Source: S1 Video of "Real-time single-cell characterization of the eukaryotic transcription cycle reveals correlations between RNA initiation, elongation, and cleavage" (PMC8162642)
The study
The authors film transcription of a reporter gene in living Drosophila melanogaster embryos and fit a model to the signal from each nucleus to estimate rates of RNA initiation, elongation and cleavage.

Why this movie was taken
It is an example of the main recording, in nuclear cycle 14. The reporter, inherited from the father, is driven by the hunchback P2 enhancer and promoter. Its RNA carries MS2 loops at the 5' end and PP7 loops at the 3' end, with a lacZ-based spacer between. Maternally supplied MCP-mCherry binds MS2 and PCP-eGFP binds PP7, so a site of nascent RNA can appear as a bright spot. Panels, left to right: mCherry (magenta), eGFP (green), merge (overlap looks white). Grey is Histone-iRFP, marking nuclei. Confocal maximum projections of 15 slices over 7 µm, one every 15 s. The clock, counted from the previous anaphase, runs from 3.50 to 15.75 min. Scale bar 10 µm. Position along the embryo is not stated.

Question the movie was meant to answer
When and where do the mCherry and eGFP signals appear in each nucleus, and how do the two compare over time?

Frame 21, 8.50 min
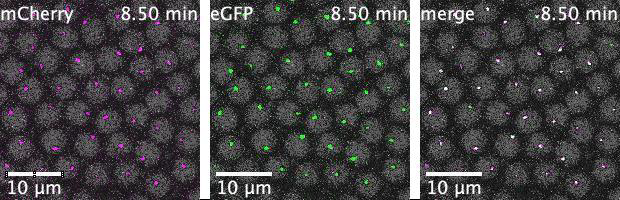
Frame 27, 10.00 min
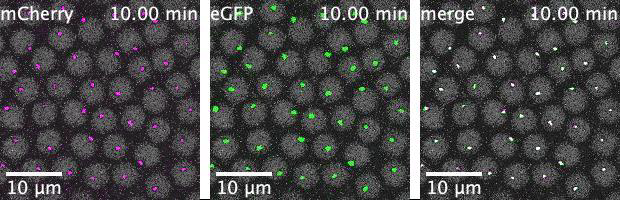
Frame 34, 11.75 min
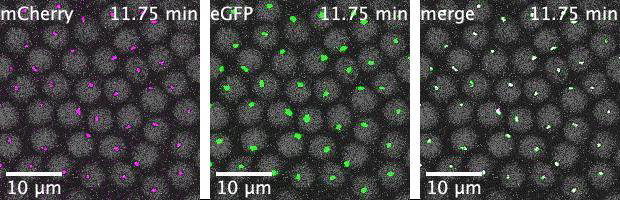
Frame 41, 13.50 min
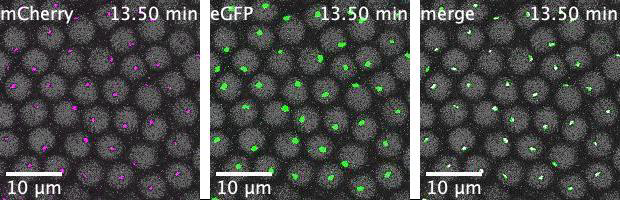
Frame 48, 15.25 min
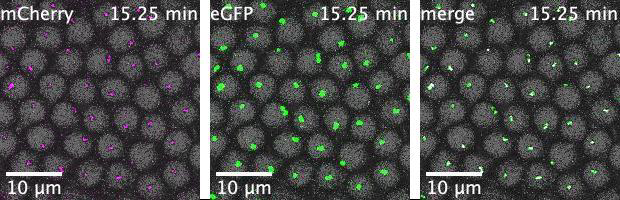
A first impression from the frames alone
One locus goes from weak, to among the strongest, to two-lobed: a possible second gene copy joining in. Seen: this locus stays among the weaker PCP sites until about 9.25 min, grows to one of the largest by 11.75 min, shrinks, grows again by 13.50 min, becomes two-lobed from 14.50 min and shows two foci at 15.75 min. My notes treated the surge and the doubling as separate, but they occur in the same nucleus. Known: the locus replicates during cycle 14 S phase, and sister copies can be transcribed separately. Inference: part of the rise could be added template after local replication, with the sisters resolving later. Bursting of an unchanged number of copies followed by ordinary locus motion is a strong alternative.

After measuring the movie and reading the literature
A reporter spot surges, later splits in two
In one fly-embryo nucleus a spot of new RNA rose from below average to the brightest of 31 tracked, and later showed two points for over a minute; the points may be the two copies of a duplicated gene, but no DNA was marked and nothing shows that duplication caused the brightening.

What cannot be tested comes first: there is no DNA or replication marker, only maximum projections every 15 s, and the other movie ends too early and is too dim. Cause and sister identity are therefore inference.

Seen: this PCP spot was 26th of 31 at 9.25 min, first at 11.75, ranks 9-14 around 12.25-13.25, and first again at 14.5-15.0 min. In frames 45-50 it is two-lobed in both the eGFP and merge panels, the only one of 30 fitted loci to be so in all six. Lobes are about 0.6-0.9 um apart, then 1.17 um, with comparable PCP and weak MCP. The earliest frames are near the resolution limit: one falls below my cutoff in a second fit, and a cruder size measure singles the locus out in only some frames. Short doublets are common: 13 of 31 loci pass at least once in frames 33-50, and one other for four frames. The last dimming is mostly light leaving the measuring window.

The reporter is paternal only, at 38F1, so the partner cannot be a homologous allele. Cycle 14 loci are thought to replicate within an average of 10 min, and hunchback sisters have been resolved in fixed, younger embryos. Sister copies are the likeliest reading, about 65%; motion during a stack or an open single locus remain possible.

Did replication feed the surge? Evidence is mixed and indirect. For it, both colours keep part of their gain: relative PCP goes from 0.76 to 1.36 and MCP from 1.17 to 1.61, each the third largest gain of 31. Against it, MCP was already high at several earlier times, so there is no clean step; sharp MCP and PCP peaks come one frame apart although transit should take about 2.4 min; population fluctuations correlate mainly at zero lag, suggesting a shared optical part. Three of 31 loci made comparable rank swings, and one of those split persistently. Rise fold does not predict late elongation (rho 0.12); mean brightness does (0.69), but the size measure depends on brightness. Ordinary fluctuation is preferred at about 60%, replication about 18%.

I opened all five main figures and searched the text, S1 File, letters and review; the passages found mention neither sisters nor replication. The nearest paper is PMC9114328. What is left as new is one live example, in one nucleus of one movie. It also suggests, without testing the paper's own window, that a small window may under-count a split spot.

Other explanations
Replication during the movie adds template and contributes to the surge (about 18%): for, the partly kept gain in both colours, relative MCP rising from about 0.8 at 8.25-8.5 min to 1.4-1.7 at 9.75-10.75, and published average replication of nc14 loci within about 10 min (28). Against, MCP was also about 1.4-1.6 times the median at 7.5, 8.0 and 9.0 min, so no clean step (13); rise fold does not predict late elongation across 31 loci (rho 0.12, p 0.51; 0.05 without the target); 1 of 3 loci with such rank swings split persistently. Mean 10-12 min brightness (rho 0.69) and late brightness (rho 0.91) do correlate with late elongation, which favours a link on its face, but that size measure depends on brightness.
Focus or projection alone explains the surge (about 20%): zero-lag two-colour peaks; no z data.
One copy moving between slices gives the doublet (about 17%): stack every 15 s, maximum projection; short-lived passes in 13 of 31 loci show such shapes are common singly; a six-frame run on a similar axis argues against.
Decondensed single locus or RNA leaving the site (about 15%): not excluded.
Neighbour or homolog, saturation or compression (about 3%): neighbour keeps its own spot (4, 6); lobes repeat in the merge panel.

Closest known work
Nearest: PMC9114328 (opened passages): smFISH of hunchback, nc11-13; resolves active sister pairs (cutoff 0.71 um) and says some bright loci may be unresolved sister pairs. Same: hb sisters seen as two transcribing sites. Differs: fixed, endogenous gene, earlier cycles. Left as new: one live nc14 example over six frames, with its earlier trace.
PMC7864633 (opened passages, 28): live MS2, paternal eve BAC, nc14; loci replicate within an average of 10 min, two sister copies per nucleus, not in general discriminated; two-promoter model.
PMC9667882 (opened passages, 35): hbP2-MS2-lacZ; replication inhibitors delay and suppress it.
PMC5402966 (opened passages, 27): eve2 bursting; no sister passage returned.
Absence elsewhere is limited to the openly licensed abstracts that I searched.

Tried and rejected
First two-Gaussian fit printed nothing. Single-start fit (17) skipped even frames before 44 and flagged locus 27 in frames 26, 28, 30, 32, 40 and 42; it lies beside the scale bar, and with the bar masked it passes once in frames 33-50 (41). Frames before 33 were not refitted, so its early flags are unresolved. My earlier statement that the target's gain was not kept was too strong and is withdrawn (41). Elongation-intensity correlation failed for the population (NaN) and was 0.11 for the target (13), which gives no support to lobe separation driving the intensity. S2 script crashed once (24) and was redone (31).

